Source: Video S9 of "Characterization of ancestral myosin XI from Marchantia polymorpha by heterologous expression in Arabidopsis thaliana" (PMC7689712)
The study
The authors study myosin XI, an actin-based motor protein, from the liverwort Marchantia polymorpha. They measure its properties in vitro, express it in Arabidopsis cells and in Arabidopsis myosin XI mutants, and also look at intracellular movement in Marchantia itself.

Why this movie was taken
It is the label-free look at a living Marchantia rhizoid, the liverwort's own cell type, without any introduced myosin construct. The plants are described as wild-type accession Takaragaike-1, grown on half-strength Gamborg's B5 medium. It is a single-panel differential interference contrast (DIC) view in grey, with no fluorescent marker. The rhizoid lies horizontally with its rounded end at the left. Images were taken every 10 s for 10 min (61 frames). A white scale bar is at lower right; its length is not given. The age of this rhizoid is not stated for this movie (three-day-old rhizoids were used for a related staining experiment).

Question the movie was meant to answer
What movement, if any, can be seen inside a living rhizoid, and does the cell itself change over the recording?

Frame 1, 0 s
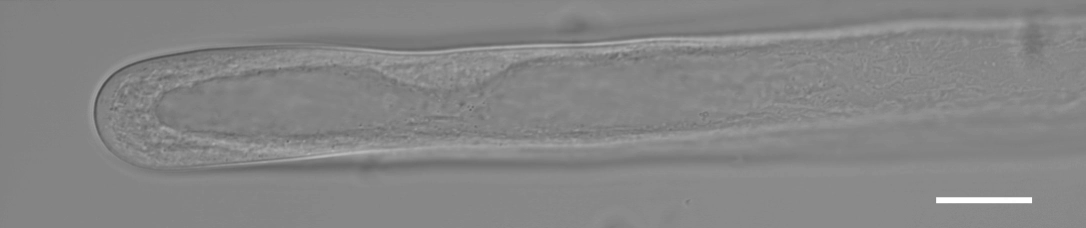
This is a rhizoid, one long tubular cell that anchors a liverwort and extends by tip growth. In tip-growing plant cells generally, turgor stretches a soft wall at the apex while secretory vesicles add membrane and wall material there. Actin filaments and myosin XI commonly carry organelles and help deliver those vesicles. DIC shows refractive-index differences, so it can reveal organelles, vacuole and wall, but not actin or myosin. The movie therefore asks how much the native cytoplasm moves, and whether the tip advances, without identifying the motor.

The cell looks intact, turgid and polarised: its wall is smooth and domed, and cytoplasm fills the apex as a granular cap. A thin, smoother layer separates the larger granules from the apical wall, probably a zone that excludes big organelles and could hold vesicles too small to resolve. Behind the cap, smooth vacuole presses the cytoplasm into a thin layer along the flanks. Further back, a thick wedge of cytoplasm bulges inward from one flank and pinches the vacuole into two lobes, which may still be connected out of focus. That wedge could house the nucleus, but no nuclear outline is clear. A single frame cannot show whether the tip is growing or the granules are moving.

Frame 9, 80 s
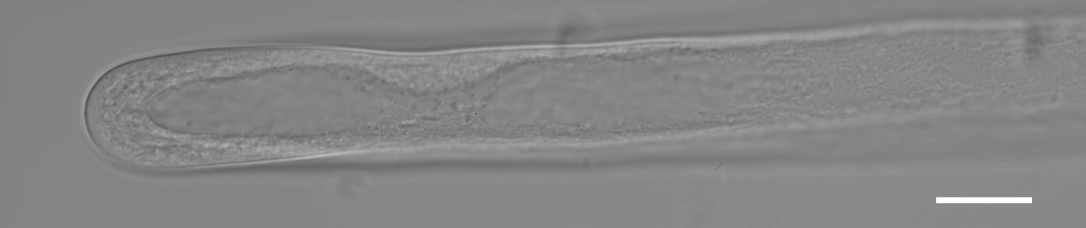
The rhizoid is growing at its tip: the apical dome advances smoothly by about a tenth of a scale bar in 80 s, while the shank wall and fixed material beside it stay in place, which argues against drift of the whole cell. The advance looks steady rather than pulsed at this sampling. The dome keeps its shape, as expected if new wall is added and yields to turgor mainly at the apex.

The front of the vacuole moves forward too, so the granular cap keeps roughly the same depth. The lateral wedge also migrates tipward, by about 0.11 bar, keeping its outline and its distance from the apex. The cell is therefore carrying its polarised layout along with the tip, wedge included. A nucleus positioned relative to the tip would behave this way, but so would cytoplasm drawn forward as a block.

In the bridge of cytoplasm beneath the wedge, a larger round body drifts tipward, while small dark granules at the bridge's rear edge shift slightly away from the tip during the first 40 s. Organelles there are not sharing one movement. Actomyosin transport probably contributes, but DIC does not show the motor, and 10 s sampling is too coarse to follow most granules in the cap.

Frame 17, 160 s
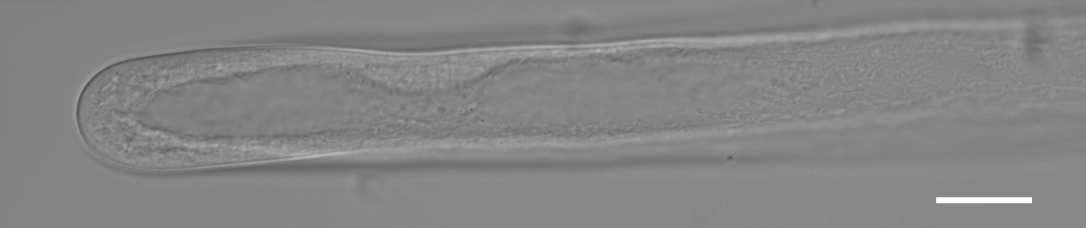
The rhizoid keeps growing at its tip at much the same pace, with the apex gaining a little under another tenth of a scale bar while the shank wall stays put. No pause or burst stands out at 10 s sampling. The dome holds its width and curvature, so wall supply and turgor-driven yielding are probably still balanced.

The vacuole again extends forward with the apex, keeping the cap from deepening, but its leading end has become narrower as the surrounding cytoplasm redistributes. The tonoplast is thus a deformable boundary, probably shaped by cytoplasmic flow and cytoskeletal forces.

The lateral wedge keeps migrating tipward, by nearly a tenth of a bar, at least as far as the apex. It stays against its flank with the same outline, and a dark granule on its leading slope advances with it. Its lens-like shape and its steady distance from the tip are compatible with a nucleus, but a cytoplasmic pool could look similar.

Round bodies in the bridge drift tipward with the wedge, whereas the bridge's rear edge stays close to its place beside the shank. The cap and flank granules keep rearranging without a resolvable net direction, their motor still unidentified.

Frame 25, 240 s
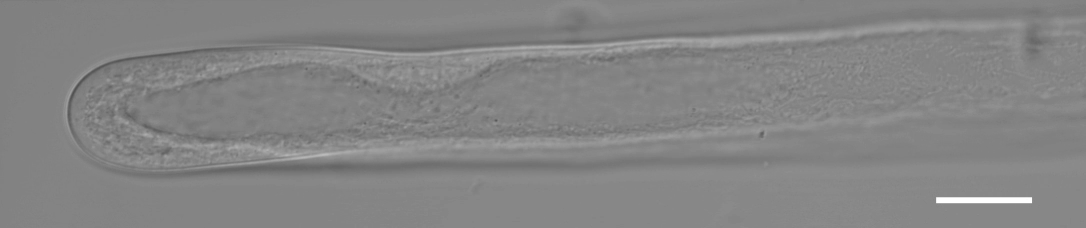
The rhizoid keeps elongating by tip growth: the apex gains about another tenth of a scale bar in small, even steps while the shank wall stays in place. The dome's unchanged form again fits wall delivery keeping pace with turgor-driven yielding. The front of the vacuole follows and stays tapered, so the granular cap gets no deeper. The lateral wedge advances by about 0.09 bar, nearly the same as the apex. The front vacuole lobe between them is therefore being carried forward at about its original length rather than stretched to fill the new space. If the wedge holds the nucleus, that nucleus is tracking the tip.

The cytoplasm is not moving as one stream. Near the tipward end of the bridge beneath the wedge, one dark granule almost holds its position from about 200 to 240 s, while another in the nearby flank is distinct only at 210 s. Behind the bridge, a third dark granule creeps away from the tip by about 0.14 bar from 160 to 240 s, opposite to the wedge. The paused granule may be tethered, and the rearward one may be riding a separate cytoskeletal track or a local return flow. None reveals its motor.

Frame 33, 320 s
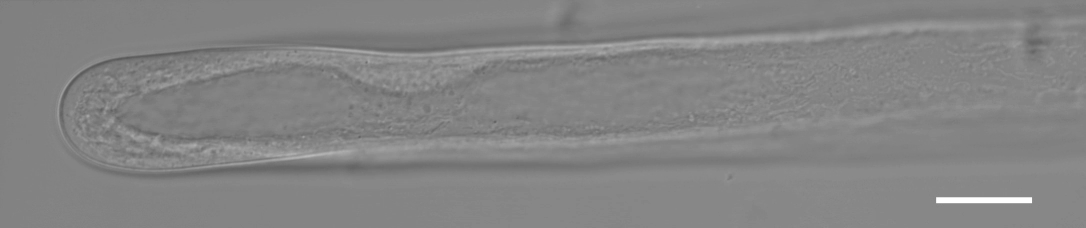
The rhizoid keeps growing at its tip, and the lateral wedge keeps pace behind it. The apex gains a little under another tenth of a scale bar in even steps with its dome unchanged, so wall delivery and yielding still appear balanced. The vacuole's front follows; its end rounds out around 280 to 300 s and tapers again by 320 s, so the tonoplast is reshaped within tens of seconds while the cap stays about as deep.

The wedge advances by about 0.075 bar without deepening, and a dark granule at its margin shifts tipward by nearly as much as the apex advances, while the shank wall stays in place. Cytoskeletal pulling or local cytoplasmic flow could do this. A nucleus that follows the tip at a near-constant distance, as in Arabidopsis root hairs (PMC13596882), is possible but unproven.

Elsewhere, organelles behave individually: one bright granule in the opposite flank holds almost still from 270 to 320 s, suggesting tethering or a pause, while neighbouring granules rearrange. That argues against one uniform stream here, but identifies no motor.

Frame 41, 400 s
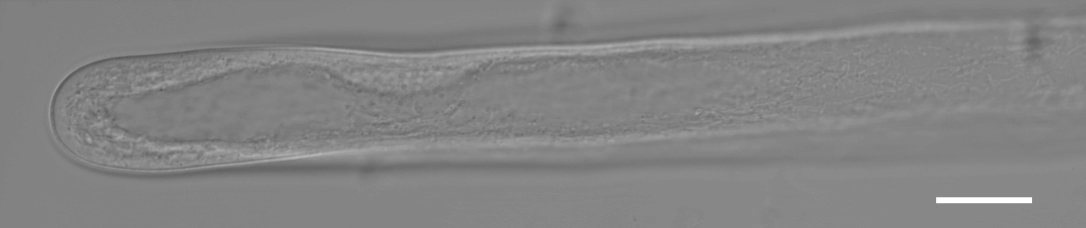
The rhizoid keeps extending by tip growth, its apex gaining roughly another tenth of a scale bar in even steps with its dome unchanged. The vacuole's front still follows and has become blunt again by 380 to 400 s. The lateral wedge continues its tipward migration by about 0.08 bar: its leading slope advances, and a dark granule on its margin moves forward by somewhat less than the apex. Such persistence makes a passing deformation unlikely and is compatible with a nucleus following the tip, though none is resolved.

In the opposite flank, a dark granule slips slightly away from the tip between 320 and 390 s, while the bright granule already holding still there stays put to about 390 s. Forward, backward and stationary behaviour within one short stretch suggests locally controlled transport and tethering, probably along the cytoskeleton.

In the bridge, a larger round body stays visible throughout and drifts tipward by about as much as the apex, so this cytoplasm is being drawn along with the wedge. Lengthwise streaks also run through the bridge. These could be cytoplasmic strands or elongated organelles such as mitochondria; DIC cannot show whether actin lies beneath.

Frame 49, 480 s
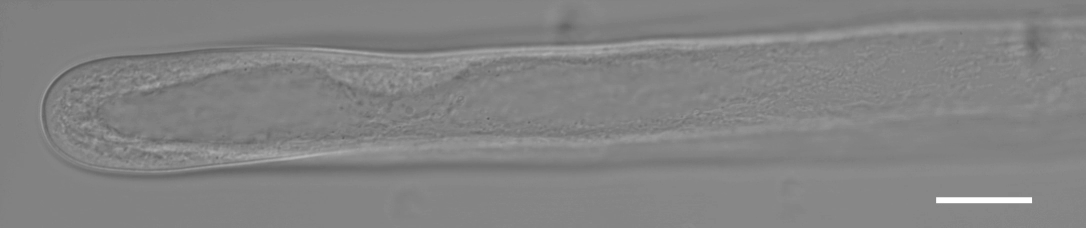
The rhizoid keeps growing at its tip at an undiminished pace. The apex gains a little under another tenth of a scale bar with its dome intact, and the vacuole's front follows, so the granular cap stays about as deep.

The lateral wedge keeps migrating as a unit: its rear slope shifts tipward with its front, by about a tenth of a bar, while the shank wall stays in place. A small round body inside the wedge glides tipward steadily, and a fainter one in the bridge below moves with it, each covering roughly the apex's advance or slightly more. Such slow, shared motion suggests a domain pulled or carried as a unit, probably by the cytoskeleton. Coarse granularity alone does not make the wedge an organelle pool. In the study's mitochondrial recording, whose cell outline and tip match this one frame for frame, mitochondria are sparse inside the wedge but plentiful along the flank and in the bridge. A nucleus, which excludes mitochondria, therefore fits well, though without a nuclear marker it is not proven.

Small dark granules appear in the bridge around 440 to 470 s and some are lost by 480 s, through transport or defocus. Just behind the bridge, another creeps away from the tip by about 0.1 bar from 420 to 470 s. Slow collective drift thus coexists with individual organelle movement in the opposite direction; neither identifies a motor.

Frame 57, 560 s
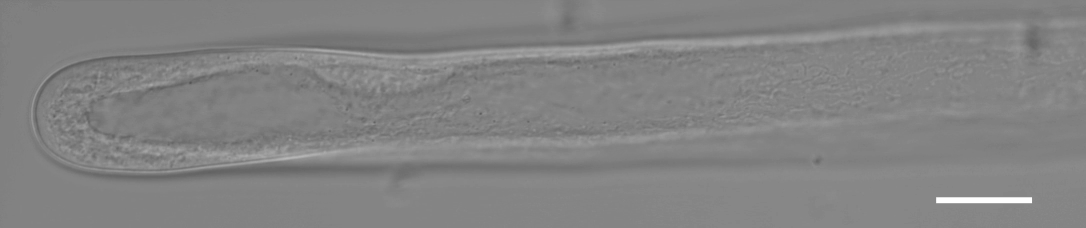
The rhizoid is still growing steadily at its tip, gaining a little under another tenth of a scale bar with its dome unchanged. That brings the total to a little over 0.6 bar, with no sign of slowing.

The cap's organelles reshuffle so much within 10 s that few can be followed, yet the larger granules stay out of the thin smooth layer beneath the advancing apical wall. Its persistence strengthens the idea of an exclusion zone that moves with the tip. In other tip-growing plant cells, fine apical actin and packed vesicles help keep large organelles out, but neither is resolved here.

The vacuole's blunt leading end advances slightly more than the apex, so the cap becomes a little shallower. Its depth is thus held only loosely, as expected of a tonoplast continually reshaped by moving cytoplasm.

The lateral wedge keeps migrating tipward by about a tenth of a bar, front and rear slopes together. The bridge's rear margin has hardly moved with it, so granular cytoplasm now trails behind the wedge and occupies what was the front of the rear vacuole lobe relative to the wedge. In the flank further back, a dark granule slips away from the tip by about 0.1 bar from 520 to 560 s, against the wedge's movement.

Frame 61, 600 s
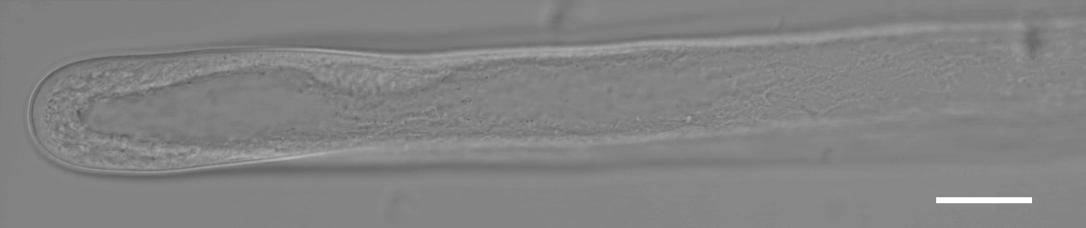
The rhizoid moves its organelles in both directions at once while its tip keeps growing. Behind the bridge, near the flank opposite the wedge, two dark granules travel steadily tipward together, covering about 0.12 and 0.16 of a scale bar in 40 s, three to four times the apex's gain. Near the wedge-side flank, another granule moves away from the tip from 570 s and slows by 590 to 600 s, while a small round body between them stays still. One cell-wide drift or stream cannot explain this. The sustained, directed runs fit transport along separate cytoskeletal tracks or local strand flow better than diffusion. In Arabidopsis root hairs, tipward and baseward mitochondria likewise use different actin filaments (PMC2694364). Actomyosin XI is a likely driver, though untested here.

The apex gains about 0.04 bar, close to its usual pace, bringing the total to roughly 0.67 bar over 10 min. The dome is unchanged and the vacuole's front again follows. The wedge advances by about 0.05 bar, so it still keeps up with the tip. The recording therefore ends with growth, wedge migration and organelle traffic all still active.

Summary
A rhizoid anchors the liverwort and lengthens by tip growth. In tip-growing cells generally, turgor stretches a soft apical wall while vesicles supply membrane and wall material. From 0 to 600 s this rhizoid's apex advanced at a nearly constant pace, about 0.67 scale bar in total. The dome kept its shape and the shank wall stayed in place, so supply and yielding were probably balanced. The vacuole's front followed, keeping the granular cap between about 0.65 and 0.5 bar deep, shallowest at the end. Its leading end narrowed and blunted more than once (narrow by 160 s, rounder near 280 to 300 s, narrow at 320 s, blunt from 380 s).

The lens-shaped wedge behind the front vacuole lobe migrated tipward from the first minute, about 0.7 bar in all, keeping pace with the apex in every interval. The front lobe was thus carried forward at nearly constant length. The bridge's rear margin hardly moved, so the bridge lengthened behind the wedge. Individual organelles paused (270 to 390 s), drifted with the wedge, crept away from the tip (160 to 240 s and 420 to 470 s) and ran in opposite directions (560 to 600 s). The cell renewed its polarised layout as it grew.

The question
The movie clearly shows that the living rhizoid's contents move and that the cell changes by elongating at its tip. The frames at 0, 160, 320, 480 and 600 s show the growth, along with the vacuole front and wedge moving forward. The 560 to 600 s frames best show granule runs in opposite directions, which excludes drift of the whole cell as the explanation.

The answer about transport is only partial. At 10 s sampling only slow granules can be followed, so fast transport could be missed and flow patterns remain uncertain. DIC shows neither actin nor motor, so the movie cannot assign movement to myosin XI. Absolute speeds need the missing scale-bar length. If this cell is about 21 µm wide, like mature Tak-1 rhizoids (PMC8177534), the tip grew at very roughly 1 µm/min.

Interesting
First, the wedge kept a nearly constant distance from the apex, although the shank wall beside it did not move. In the study's mitochondrial recording of what appears to be this same cell, mitochondria are sparse inside the wedge but common around it, as expected of a nucleus. In Arabidopsis root hairs the nucleus follows the tip at a near-constant distance (PMC13596882). I am confident of the migration and consider a nucleus likely, not proven. A nuclear marker, with actin or microtubule inhibitors, would test both.

Second, a thin layer beneath the apical wall, about a tenth of a bar deep, stayed free of large granules while the tip advanced; in the mitochondrial recording the signal also begins about that far behind the wall. It may be a vesicle-rich zone from which fine actin helps exclude organelles. The layer is fairly clear, its contents unknown. Vesicle and actin markers, then low-dose latrunculin, would test this.

Third, the bridge joining the wedge to the opposite flank left granular cytoplasm behind as the wedge moved on, and mitochondria occupy that zone in the companion recording. Its rear margin may be anchored to the cortex while its tipward part is pulled along. The lengthening is fairly clear, the anchoring a guess. Fast confocal stacks with tonoplast and actin markers, in wild-type and myosin XI-deficient rhizoids, would help decide.

